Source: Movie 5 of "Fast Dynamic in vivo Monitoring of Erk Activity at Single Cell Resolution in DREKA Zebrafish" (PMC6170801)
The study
The authors made a transgenic zebrafish, DREKA, that expresses the Erk kinase translocation reporter ERK-KTR-Clover from the ubiquitin promoter, and use it to follow Erk signalling in single cells of living embryos. The green mClover reporter lies mainly in the nucleus when Erk is inactive and in the cytoplasm, sparing the nucleus, when Erk is active.

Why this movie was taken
It is one of a set of laser-wounding recordings with a drug or 0.1% DMSO. Here 26 hpf embryos were kept for 3 h in 10 µM trametinib, a MEK1/2 inhibitor, then embedded in agarose containing the drug. A local wound was made by laser and mClover (green) in muscle cells was recorded by confocal microscopy, 40x objective. Single panel; the wound is not labelled. The printed clock runs from 0 to about 15 min; its zero relative to wounding and the frame interval are not stated. Scale bar 25 µm.

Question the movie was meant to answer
With MEK1/2 inhibitor present, does the reporter's distribution between nucleus and cytoplasm in muscle cells change after a laser wound, and if so where and when?

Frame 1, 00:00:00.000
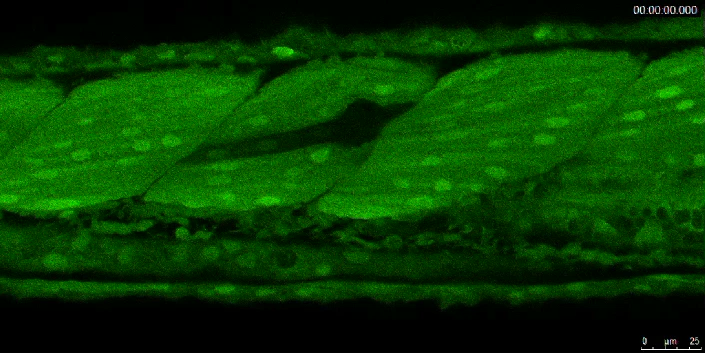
The trunk muscle here is divided into myotomes, blocks of elongated fibres that run between oblique myosepta and anchor there. Each cell carries ERK-KTR-Clover, an Erk substrate that shuttles in and out of the nucleus. When MEK1/2 phosphorylates Erk, active Erk phosphorylates the reporter, which favours its export; when Erk is quiet, the reporter builds up in nuclei. Damage can activate Erk in surviving cells through released or receptor-bound signals, so the experiment asks whether that response still occurs when trametinib blocks MEK.

At clock zero the muscle reads as Erk-low: throughout the myotomes, oval nuclei stand out brighter than the surrounding sarcoplasm, as do many nuclei in the tissues above and below. The contrast is modest, with plenty of reporter still in the cytoplasm, and a single frame cannot separate drug effect from normal resting state.

One myotome contains a dark, fibre-shaped strip running most of its length and widening near the myoseptum, with very faint nuclei inside. This is probably the wound, where one or a few ruptured fibres have lost soluble reporter, so the injury likely precedes this frame. Fibres bordering it still have reporter-rich nuclei, so no Erk response is evident there yet.

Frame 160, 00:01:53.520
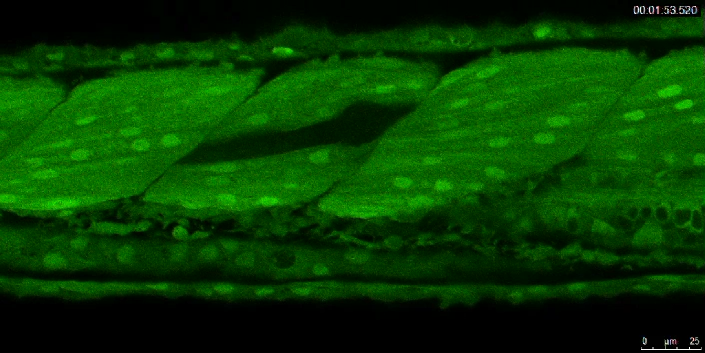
The injured fibre or fibres are losing soluble contents and broadening. At first the swollen part near the myoseptum is darkest, while the tapered end and its nuclei still hold reporter. The nuclei then lose their contrast in order, from the one nearest the swelling within about a minute to the farthest by about two, and the sarcoplasm dims more slowly. Erk-driven export would pass reporter from nucleus into sarcoplasm of an intact fibre; here both lose it, as expected if ERK-KTR-Clover drains through torn sarcolemma, probably near the swelling. Bleaching is unlikely, because bordering fibres keep their signal.

The dark territory meanwhile widens along its narrow part, from about 8 to 12 µm midway along, while the rounded swelling slims slightly. Water entering the torn fibre would do this; reporter loss from an overlapping fibre or a change in optical section could contribute.

Surviving fibres show no Erk response. Nuclei just above and below the wound, and in neighbouring myotomes, stay brighter than their sarcoplasm. In the DMSO recording of the same set, nuclei near the wound are already clearly reporter-poor by this clock time, so silence here already fits MEK inhibition, though the two clocks may not start at the same delay after wounding.

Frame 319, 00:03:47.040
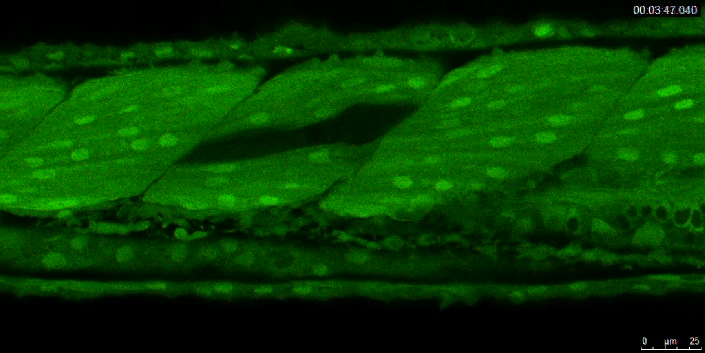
The surviving fibres stay in the Erk-low state nearly four minutes into the recording. Nuclei directly above and below the wound still hold more reporter than their sarcoplasm, as do those in the flanking myotomes, and no ring of reporter-depleted nuclei forms around the injury. In the DMSO recording of the set, nuclei within about 40 µm of the wound have dropped to roughly half to 60% of their sarcoplasm by this clock time, so the retention here fits trametinib keeping MEK from activating Erk.

A few nuclei above the wound, near the myoseptum, become more distinct. That is the opposite of Erk-driven export; they are probably moving into the optical section, since other nuclei fade from view meanwhile.

The injured territory does not refill. It goes on widening along its narrow part, more slowly, to about 13 to 14 µm midway along, which fits continued swelling of the ruptured fibre. The DMSO wound widens too, so this does not depend on the drug. Residual reporter keeps draining toward the tapered end, and a small, darker spot appears at the waist. Nuclei beside the wound keep their reporter, so the bordering fibres have probably stayed sealed.

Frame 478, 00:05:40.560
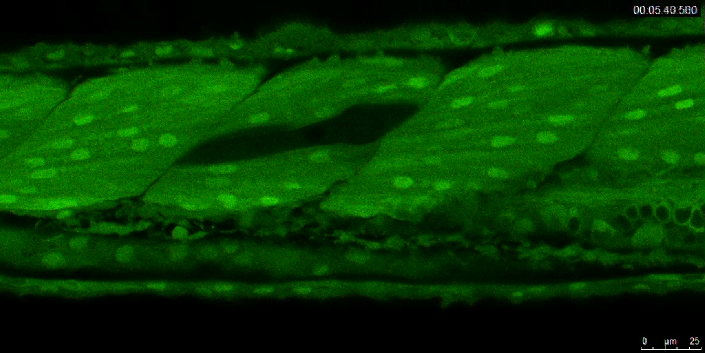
The surviving muscle remains Erk-low, with no sign of a delayed response by 5 min 40 s. Nuclei bordering the wound on both sides, and those in the flanking myotomes, still hold more reporter than the sarcoplasm. The nucleus just below the wound near the myoseptum looks slightly fainter, but its surroundings gain no matching signal and distant nuclei vary as much, so a small focus shift explains it better than export. Sustained retention continues to fit MEK inhibition.

The ruptured territory does not refill and widens only a little more, so its early broadening is slowing. The dark spot at its narrow waist deepens within a faint residual haze. It lies where one of the faint nuclei sat at the start, so it is probably that nucleus, now emptied of reporter and darker than the remnant of sarcoplasm around it. This reversal reports drainage from a torn cell, since living fibres beside it show nothing similar. The haze may be reporter trapped in contractile material, or blur from neighbouring fibres.

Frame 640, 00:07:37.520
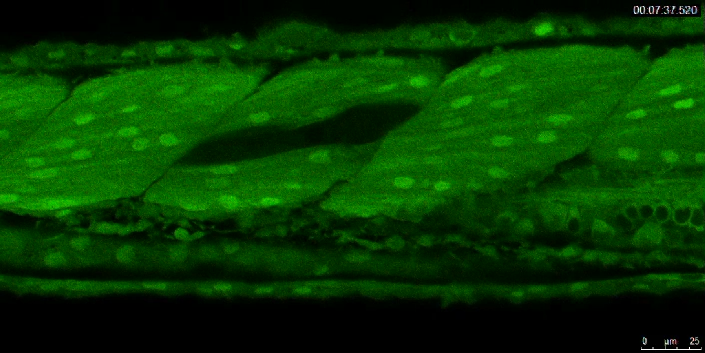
The surviving muscle keeps Erk low through 7 min 37 s. Nuclei on both sides of the wound still hold more reporter than their sarcoplasm, and the neighbouring myotomes look the same. The nucleus just below the wound near the myoseptum, which had looked fainter, stands out clearly again. That recovery supports the earlier reading of a small focus shift and argues against the start of Erk-driven export there.

One nucleus in the myotome beside the wound's tapered end now looks slightly hollow. Adjacent nuclei stay filled and its sarcoplasm does not brighten, so this single late change is more likely a different optical section or noise than a local Erk response.

The ruptured territory does not refill and has almost stopped widening, and bordering fibres have not moved in to close it. Inside it, fainter dark patches are emerging close to where the other two nuclei had been, which supports reading the dark waist spot as an emptied nucleus. The longer surviving nuclei retain reporter, the less a slow response can explain the silence, and in the DMSO recording nuclei around the wound are strongly depleted by this clock time. That fits continued MEK blockade.

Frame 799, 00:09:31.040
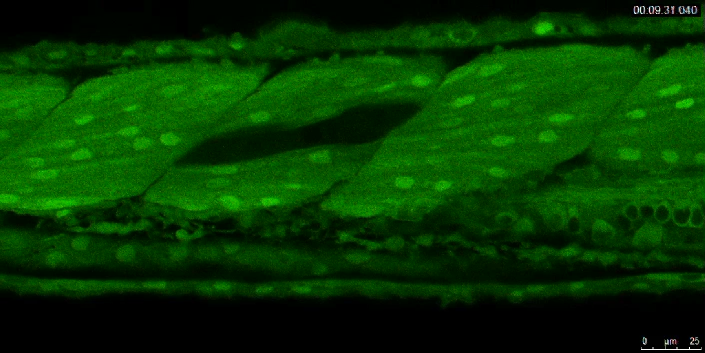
The surviving muscle stays Erk-low through 9 min 31 s, with no redistribution of the reporter around the wound. Nuclei along both edges of the ruptured territory still hold more ERK-KTR-Clover than their sarcoplasm, and so do those in the flanking myotomes. The nucleus near the tapered end that had looked slightly hollow is filled again, so its brief change was probably noise or a shift in optical section. Sustained Erk-driven export should have kept that nucleus depleted.

The ruptured territory keeps its outline and stays empty. Its neighbours show no progressive reporter loss, so their membranes probably remain intact, and they have not moved in to close the gap.

In the thin tissue overlying the muscle, small reporter-free spots become clearer beside a bright nucleus. They may be vacuoles coming into the optical section. They lie outside the muscle and spare the nucleus, so they give no evidence of Erk activation.

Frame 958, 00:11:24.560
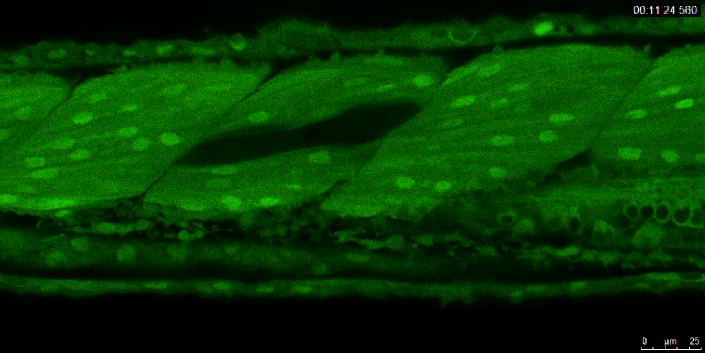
The surviving muscle remains Erk-low through 11 min 24 s. The same nuclei, both along the wound's edges and across the myoseptum from its tapered end, still hold more ERK-KTR-Clover than their sarcoplasm. None progressively empties, and small differences in sharpness come and go without a matching gain in cytoplasmic signal, so they look like noise or focus. In other cells, such reporters respond to Erk within minutes, so continued nuclear retention makes a merely delayed response less likely and fits sustained MEK blockade. It cannot exclude a weak or later response, or by itself prove that trametinib prevented one.

The ruptured territory stays empty, without refilling or widening. Its border with reporter-filled fibres remains sharp, so the neighbours have probably kept their membranes intact. Neither repair nor secondary fibre loss is visible over this interval.

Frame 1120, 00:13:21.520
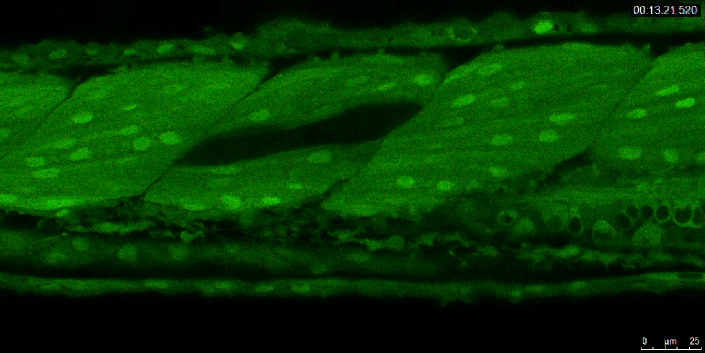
The surviving muscle remains Erk-low through 13 min 21 s, with no late redistribution of ERK-KTR-Clover. Nuclei along the wound and across the myoseptum from its tapered end still hold roughly 1.3 to 1.4 times as much reporter as their sarcoplasm. Because such reporters shuttle continuously, this steady contrast implies that the balance between import and export has not measurably shifted, as expected if MEK stays blocked.

Two nuclei in a myotome well away from the wound look fainter at the end of the interval, but only by a few per cent. Their sarcoplasm does not brighten, and nearer nuclei stay filled, so noise or a small focus shift is more likely than a wound signal reaching them.

The ruptured territory also stays empty and sharply bounded, no longer widening, so its neighbours probably remain sealed and are not replacing the lost fibre on this timescale. The case against a merely slow Erk response grows stronger: in the DMSO recording nuclei around the wound have been depleted for many minutes by this clock time and the nearest are starting to recover, so a response of that kind should have come and begun to fade by now.

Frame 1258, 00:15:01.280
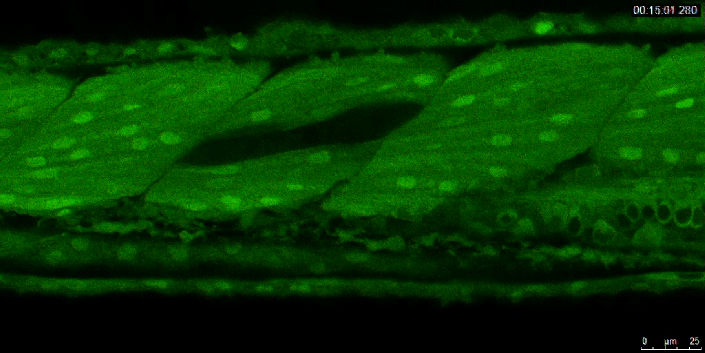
The surviving muscle ends the recording at 15 min 1 s still Erk-low: along both edges of the wound and in the flanking myotomes, nuclei hold more ERK-KTR-Clover than their sarcoplasm. One nucleus across the myoseptum from the wound's tapered end looks smaller and fainter in places, but its size and contrast only fluctuate, and the nucleus beside it, nearer the wound, stays filled. The two distant nuclei that had looked fainter do not go on fading, and no depletion spreads. Such flickers are noise or focus, not export.

The ruptured territory remains empty, with no repair, closure or further fibre loss.

Across the whole movie, the only clear reporter change was its loss from the ruptured fibre or fibres, which broadened as they emptied; that reflects leakage, and probably swelling, rather than signalling. With trametinib present, no wound-induced export was visible within 15 minutes. In the DMSO recording a similar wound drives reporter out of nearby nuclei within about two minutes on its clock, and in the recording with TAK-733, another MEK inhibitor, nuclei around the wound also stay reporter-rich. Together these support MEK as the required step, although each is a single embryo and a weak response here could be hidden by nuclei drifting in and out of focus.

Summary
Elongated muscle fibres lie in myotomes and anchor at the myosepta. Their ERK-KTR-Clover shuttles between nucleus and cytoplasm. Erk phosphorylation favours export, so reporter-rich nuclei mean low Erk activity.

At 0 min, surviving fibres already have nuclei modestly brighter than their sarcoplasm. One myotome contains a dark, fibre-shaped territory with faint nuclei, probably the laser wound. Over about 2 min those nuclei lose their contrast, starting nearest the swollen, darkest end, while the sarcoplasm dims more slowly; by 3 min 47 s the territory is nearly empty. The reporter probably leaks through torn sarcolemma rather than responding to Erk. Meanwhile the narrow part of the territory broadens from about 8 to 13 to 14 µm, and its area grows by roughly a quarter, probably because the torn fibre swells.

The broadening then slows and has largely stopped by about 9 to 10 min; through 15 min 1 s the territory neither refills nor closes. Bordering fibres retain reporter, so they have probably stayed sealed. Their nuclei and those in flanking myotomes remain reporter-rich, apart from isolated fluctuations best explained by focus or noise. The muscle therefore stays Erk-low, as expected with MEK blocked.

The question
In surviving muscle cells, I see no wound-induced shift of reporter from nucleus to cytoplasm, near the injury or farther away, through 15 min 1 s. Nuclei that are in focus hold about 1.3 to 1.4 times as much reporter as their sarcoplasm, along both wound edges and beyond, at 0, 3:47, 7:37, 11:24 and 15:01. The only clear loss is leakage from the ruptured territory, mostly within the first two minutes.

The DMSO recording of the same set shows what is missing. There, nuclei within 40 µm of the wound start level with their sarcoplasm, fall to about 0.7 to 0.8 of it by 1:53 and to about half to 60% by 3:47; weaker depletion reaches beyond 70 µm by about 6 min. The TAK-733 recording also lacks export. Dependence on MEK is therefore well supported. Others also report immediate, transient Erk activation in zebrafish muscle and skin after wounding (PMC8175085). Limits remain: one embryo per condition, no identifiable pre-wound frame, clocks not tied to wounding, and a drifting optical section that could hide a weak response.

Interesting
1. Nuclei in the ruptured territory do not just fade: places where they sat become darker than the residual haze, strikingly at the waist. The nuclear envelope may be damaged, or the reporter may drain by normal export once the cytoplasm empties, leaving some trapped in contractile material. Leakage is likely; the route is uncertain. Compare an inert, freely diffusing fluorescent protein and a nuclear-envelope marker, with a membrane-impermeant dye to show the tear.

2. Muscle nuclei look more distinct at 3:47 than at 0, even away from the wound. Erk-independent import is possible, but some nuclei come into view while others fade, so a shifting optical section is more likely, with less noise helping. Z-stacks with a nuclear marker, unwounded drug-treated embryos and a non-phosphorylatable reporter would separate these.

3. In the tissue flanking the myotomes, a cluster of round, reporter-poor profiles has bright rims, present from the start and clearest from 3:47 onward. They could be vacuoles or lumens, or nuclei excluding reporter because Erk or another kinase stays active despite trametinib. Identity is unknown; the Erk reading is speculative. A nuclear marker and phospho-Erk staining would distinguish them.

